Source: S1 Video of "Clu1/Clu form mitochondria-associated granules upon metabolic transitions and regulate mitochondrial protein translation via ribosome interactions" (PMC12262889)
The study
The authors use budding yeast and fruit flies to examine where Clu1/Clu proteins are in the cell under different metabolic conditions, what they bind, and how they relate to mRNA translation.

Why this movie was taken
It is part of the basic description of Clu1 localisation in living Saccharomyces cerevisiae (BY4741). Cells carry GFP fused to the endogenous Clu1 protein, so the single grey channel shows Clu1-GFP; there is no mitochondrial or other marker. Cells were grown to the post-diauxic phase, when the glucose in the medium has run out and they have switched from fermentation to respiration on ethanol. They were then layered on an agarose pad made with medium containing 2% glucose, so glucose is present from the start of the film. Confocal imaging, one panel, 30 frames, printed clock 0 to 29 min (about 1 min per frame). No scale bar is shown.

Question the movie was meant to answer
Does the distribution of Clu1-GFP within the cells change after glucose is given back, and if so, how and over what time?

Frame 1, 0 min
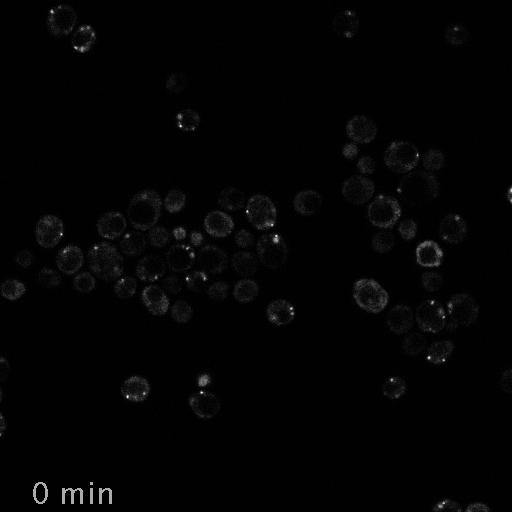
These budding yeast have used up their glucose and switched to respiring ethanol, a state that depends on mitochondria and in which bulk translation is typically lower than in fermenting cells. Clu1 is a cytosolic protein of a conserved family; losing it makes mitochondria cluster, and its relatives in animals bind mRNAs encoding mitochondrial proteins. GFP on the endogenous protein reports where Clu1 sits. Returning glucose normally triggers signalling through PKA within minutes, boosts translation and begins to repress respiratory genes, so the film asks whether Clu1's arrangement follows that metabolic switch.

At the start, Clu1 is split between two pools. Many cells hold one to several bright puncta, mostly in the cytoplasm near the cell edge, over a dimmer diffuse pool. The cytoplasm often forms a rim around a dark interior, probably the large vacuole, which excludes Clu1 and would itself push puncta outward. The cells differ: some have strong foci, while others, including several small cells or buds, look nearly uniform, although one optical section can miss foci. The puncta suggest Clu1 gathered into assemblies, but without other markers their RNA content and contact with mitochondria are unknown. Glucose is already present, so this is an early post-addition state, not a strict starved baseline.

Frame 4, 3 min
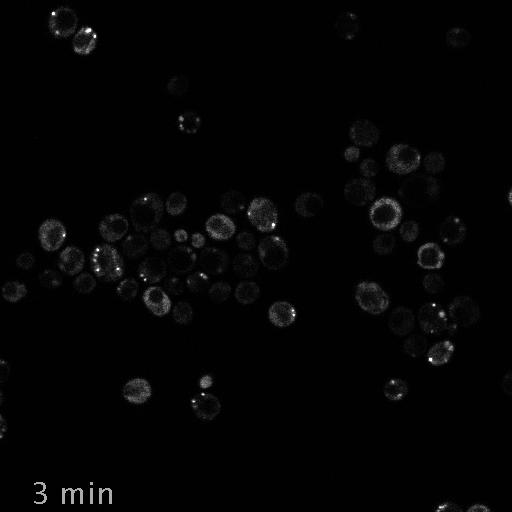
Clu1 begins to leave its assemblies in a subset of cells within three minutes, while other cells keep or even strengthen theirs. One isolated cell shows this most clearly: its two edge puncta fade step by step from 0 to 2 min, and by 3 min Clu1 is spread almost evenly through a brighter cytoplasm. A larger cell in the other cluster also changes from spotted cytoplasm to a smooth rim around the vacuole-like space, while its neighbour brightens but still holds one edge spot. The rising diffuse signal is not by itself proof of release: two cells with no visible foci double in brightness over the same minutes, so something also raises GFP signal cell-wide. Three minutes is short for making new protein and maturing its GFP. Recovery of an acidic cytosol could do it, because yeast cytosolic pH falls to about 5.5 when glucose runs out and returns to about 7 within a minute when old cells are put in fresh medium (PMC3506951), but this is a guess.

The response is not uniform. One large cell goes from one clear punctum to a row of sharp puncta along its edge, by assembly, by foci entering the optical section, or because faint foci brighten along with its cytoplasm, which also doubles. Several small cells stay strongly punctate. Cells probably differ in how starved they were or how quickly they sense glucose.

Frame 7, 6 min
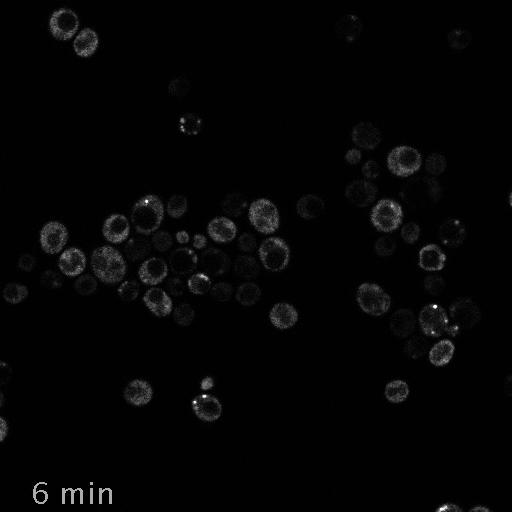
Dispersal of Clu1 from its assemblies now spreads through about half of the cells that clearly held foci, and it looks like a switch thrown cell by cell. The large cell that had gained a row of edge puncta still holds several at 4 min, as its diffuse signal rises, and has none at 5 min. Two touching cells away from the clusters clear a minute apart, and another cell loses its paired foci only between 5 and 6 min. Foci within one cell vanish nearly together and the cell's total signal does not drop when they go, which favours dissolution over degradation. Several dim, uniform cells nearby keep steady or slowly falling signal throughout, which makes focal drift a weaker explanation.

The cytoplasm of a responding cell usually starts to brighten two to three minutes before its foci go, and its foci brighten with it, so the brightening is an earlier cell-wide step rather than simply Clu1 spilling out. Such timing suggests a shared internal signal, perhaps recovering ATP or cytosolic pH, PKA activity, or resumed translation; the movie cannot separate these. Some cells lag: one mother-sized cell keeps edge foci although its diffuse signal has more than doubled, so it has begun to respond without yet dispersing them, and a small isolated cell stays punctate with little diffuse Clu1.

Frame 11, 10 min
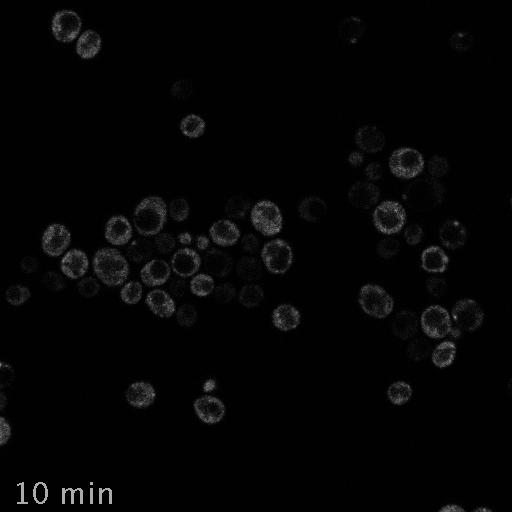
Clu1 dispersal takes in a further group of cells together and then reaches the slow ones, which pass through the same sequence late. Between 6 and 7 min several cells clear in the same minute, among them the mother-sized cell with lingering edge foci, a large cell low in the right-hand group and two cells of the main cluster. In the isolated laggard, several edge puncta give way to fewer, brighter foci by 8 min; one remains at 9 min as diffuse Clu1 rises, and none at 10 min. A large-vacuole cell in the main cluster likewise brightens its foci through 8 min, then clears by 10, and a small neighbour clears between 9 and 10 min.

The foci brighten before they go, but the diffuse signal in these cells brightens about as much, roughly twofold, over the same minutes. Foci pulling Clu1 out of the cytoplasm should instead dim the diffuse pool, so a cell-wide gain in GFP signal explains this more simply than merging or recruitment, although some merging is possible in the isolated laggard. The final step takes only a minute or two, so cells probably differ mainly in how long they take to reach a threshold. A few dim cells still hold foci, perhaps because they recover more slowly or lie partly out of focus.

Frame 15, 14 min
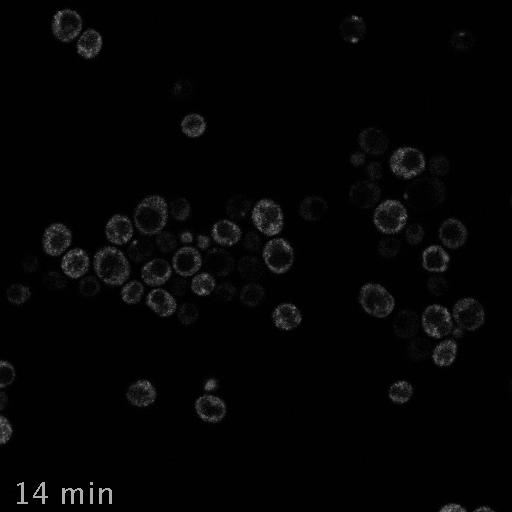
Clu1 has settled into its dispersed state in most cells, and nearly all of the slow cells complete the change. In the lower part of the right-hand group, a large cell has been brightening since about 8 min; its remaining edge focus shrinks between 10 and 11 min and is lost by 12 min, so brightening again comes before the loss of foci. A neighbour higher in that group loses its few spots between 10 and 11 min, and a cell cut by the field edge changes from a faint outline to a clear rim by 13 to 14 min.

Cells that cleared early do not rebuild large foci, so dispersal outlasts the first signalling pulse and probably reflects a maintained glucose-fed state. Their cytoplasm stays slightly grainy, but noise could produce this, so small complexes cannot be inferred. Two bright, well-focused cells of the right-hand group have not taken part: neither has brightened, one staying even throughout and the other keeping a thin rim with the same brighter patch. They may have lost the ability to respond.

One dim, isolated cell instead strengthens foci at opposite edges while its diffuse signal begins to rise, the same brightening seen before dispersal in other laggards. A few dim cells in the clusters also keep a small focus, so the response is nearly complete but not universal.

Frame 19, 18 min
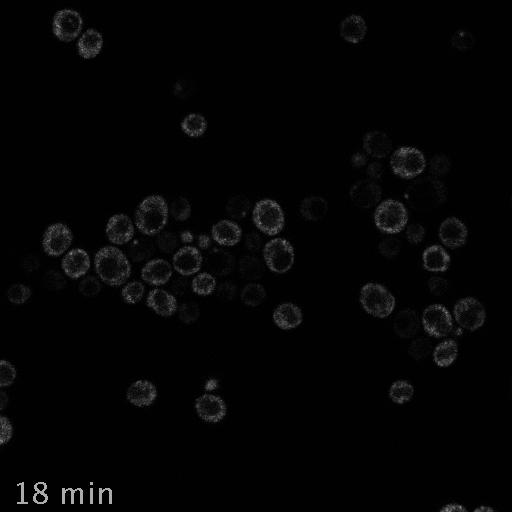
The last clear laggard now disperses its Clu1, more gradually than the others. The dim, isolated cell that had strengthened foci at opposite edges loses their contrast step by step over about three minutes, from 14 to 17 min, while its diffuse signal rises by about half. By 17 to 18 min Clu1 forms a brighter rim around its dark interior, with only a weak remnant still visible at the poles. Foci and cytoplasm had brightened together beforehand, as in the other laggards, which points to a change in the whole cell and makes a simple focus shift less likely. Its response starts about ten minutes later than in the early cells, so most of the delay lies in reaching the trigger rather than in disassembly.

Elsewhere Clu1 stays dispersed: the odd brighter speck lasts only about a frame, and no cleared cell rebuilds lasting foci. A few very dim cells keep a single small focus with little change since 14 min. They may be metabolically unresponsive, or largely outside the optical section, so their state cannot be judged.

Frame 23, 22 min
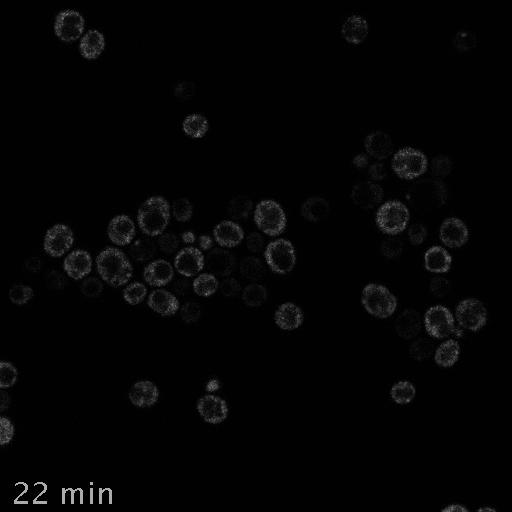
Clu1 holds its dispersed state: none of the cleared cells rebuilds lasting foci between 18 and 22 min, and the brighter grains in their cytoplasm change from one minute to the next. With glucose still available, the condition that released Clu1 probably persists, so dispersal looks like a stable new state rather than a transient response.

The remaining change is in the very dim cells. In the main cluster, one cell's single focus weakens over several minutes and is barely visible by 22 min, and the small foci in a second dim cell there and in a large dim cell of the right-hand group also fade. These cells may be releasing Clu1 last, but their diffuse signal rises little if at all, so bleaching or a slight focus shift could explain the loss equally well. One dim, isolated cell still keeps its focus, so complete release across the population cannot be claimed.

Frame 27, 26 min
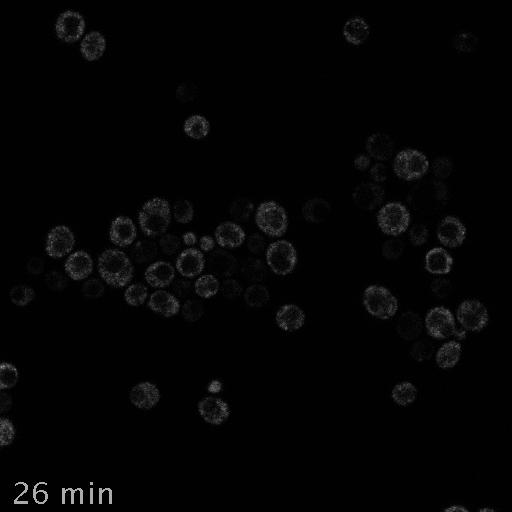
Clu1 stays dispersed in the glucose-fed cells, and the foci left in the very dim cells fade slowly rather than dissolving in a step. The large dim cell in the right-hand group loses its small spot over 24 to 26 min. The dim, isolated cell that was the clearest exception and a dim cell inside the main cluster still show weakened foci at 26 min. In another dim cell, at the upper edge of the main cluster, the old focus has faded away, but a separate one appears about a micrometre along at 25 min and is brighter at 26, so these cells are not simply emptying their last assemblies.

None of these cells gains the clear diffuse signal that accompanied dispersal in brighter cells, and the diffuse signal of several uniform dim cells has fallen slowly all along. Bleaching and small focus shifts therefore explain the fading at least as well as late dissolution, especially as these cells probably lie mostly outside the optical section.

In the well-focused cells that cleared, brighter grains still come and go within a minute, with no lasting reassembly. More than 15 minutes after most cells cleared, dispersal appears to be Clu1's steady arrangement while glucose is available.

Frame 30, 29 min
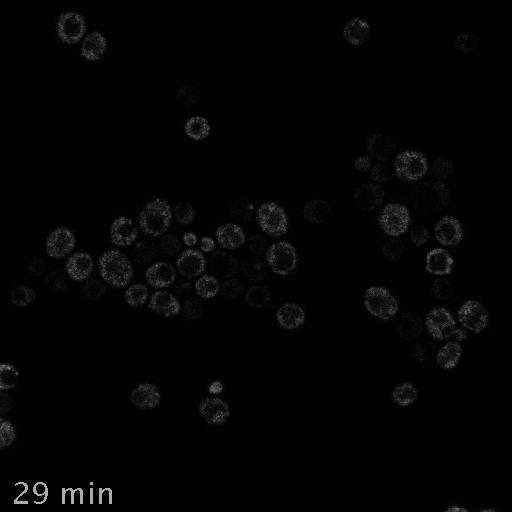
Clu1 remains dispersed to the end of the film in nearly all cells that cleared. Well-focused cells still carry it through the cytoplasm around the vacuole-like space, and their brighter grains shift from minute to minute without growing into lasting foci. The dim cell at the upper edge of the main cluster keeps its newer focus at 27, 28 and 29 min, which may be a retained assembly moving into the optical section or slow reassembly. The last laggard to clear shows a brighter patch at its edge at 28 and 29 min, too brief to call reassembly.

Overall, Clu1 leaves its assemblies within about 3 to 12 min of filmed time in almost all cells with clear foci, three quarters of them by 7 min, and by about 17 to 18 min in the last clear laggard, then stays dispersed. Two well-focused cells never visibly responded. The assemblies are therefore reversible and probably tied to the low-glucose respiratory state. Without a film of cells kept glucose-free, mounting effects cannot be excluded, and the movie cannot show whether translation, energy status, pH or signalling drives dispersal, or whether the assemblies hold mRNA.

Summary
Clu1 in respiring, glucose-depleted yeast is divided between a diffuse cytoplasmic pool and assemblies, and the assemblies dissolve into the diffuse pool once glucose is back. At 0 min many cells hold one to several puncta, mostly near the cell edge, while some look nearly uniform. By 3 min the first cells have lost their puncta. Of 24 cells with foci that could be followed, about half have cleared by 6 min, 18 by 7 min and all but one by 12 min. The last disperses its foci more gradually, between 14 and 17 min. Most responding cells first brighten throughout, cytoplasm and foci alike, about two- to threefold in total, and lose their foci a median of about three minutes after that brightening begins. The loss itself usually takes a minute or two and affects all foci nearly together, so each cell probably crosses an internal threshold linked to energy, pH, PKA signalling or translation. Clu1 then stays dispersed to 29 min without lasting reassembly in well-focused cells. Two bright, well-focused cells never respond, and a few dim cells, probably largely out of focus, cannot be judged.

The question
Yes: Clu1-GFP changes from punctate to diffuse after glucose return, within about 3 to 12 min of filming in nearly all cells with clear foci and by about 17 min in the last clear laggard. The frames at 0, 6 and 14 min show the change, 18 min shows the late laggard nearly cleared, and 29 min shows that dispersal lasts. The movie answers clearly whether, how and roughly when the distribution changes. It only partly answers whether glucose is the cause, because there is no glucose-free control and filming starts after glucose contact. Mounting, oxygen and illumination effects therefore remain possible, and the true delay from glucose addition is unknown.

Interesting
1. Cells differ by more than ten minutes in when they respond, yet the loss of foci is usually similarly fast, and each cell's brightening predicts when its foci go. This suggests a switch-like trigger and different starvation depths. I am fairly confident of the timing, less of the cause. Microfluidic glucose steps with a PKA or ATP reporter would test it.

2. The brightening is more than released Clu1 explains: it starts before the foci go, the foci brighten about as much as the cytoplasm, and cells without visible foci brighten too. It is therefore poor evidence for release or for foci merging. In other work yeast cytosolic pH is about 5.5 after glucose depletion and recovers to about 7 in fresh medium (PMC3506951), and enhanced GFP in yeast is brighter at higher pH (PMC3310042). Starvation assemblies of the translation factor eIF2B form on acidification and dissolve in under 10 min when nutrients return (PMC7358136). One pH rise could thus drive both brightening and dispersal, but this is a guess; a pH-insensitive tag and a separate pH reporter would test it.

3. The fly protein responds in the opposite direction. Clu particles form in well-fed flies, disassemble on starvation and return with insulin (PMC12136168), and the companion film of egg chambers shows puncta appearing after insulin is added. If both kinds of assembly do related work, what builds them is unlikely to be starvation as such; comparing their mRNA and ribosome content would be informative.

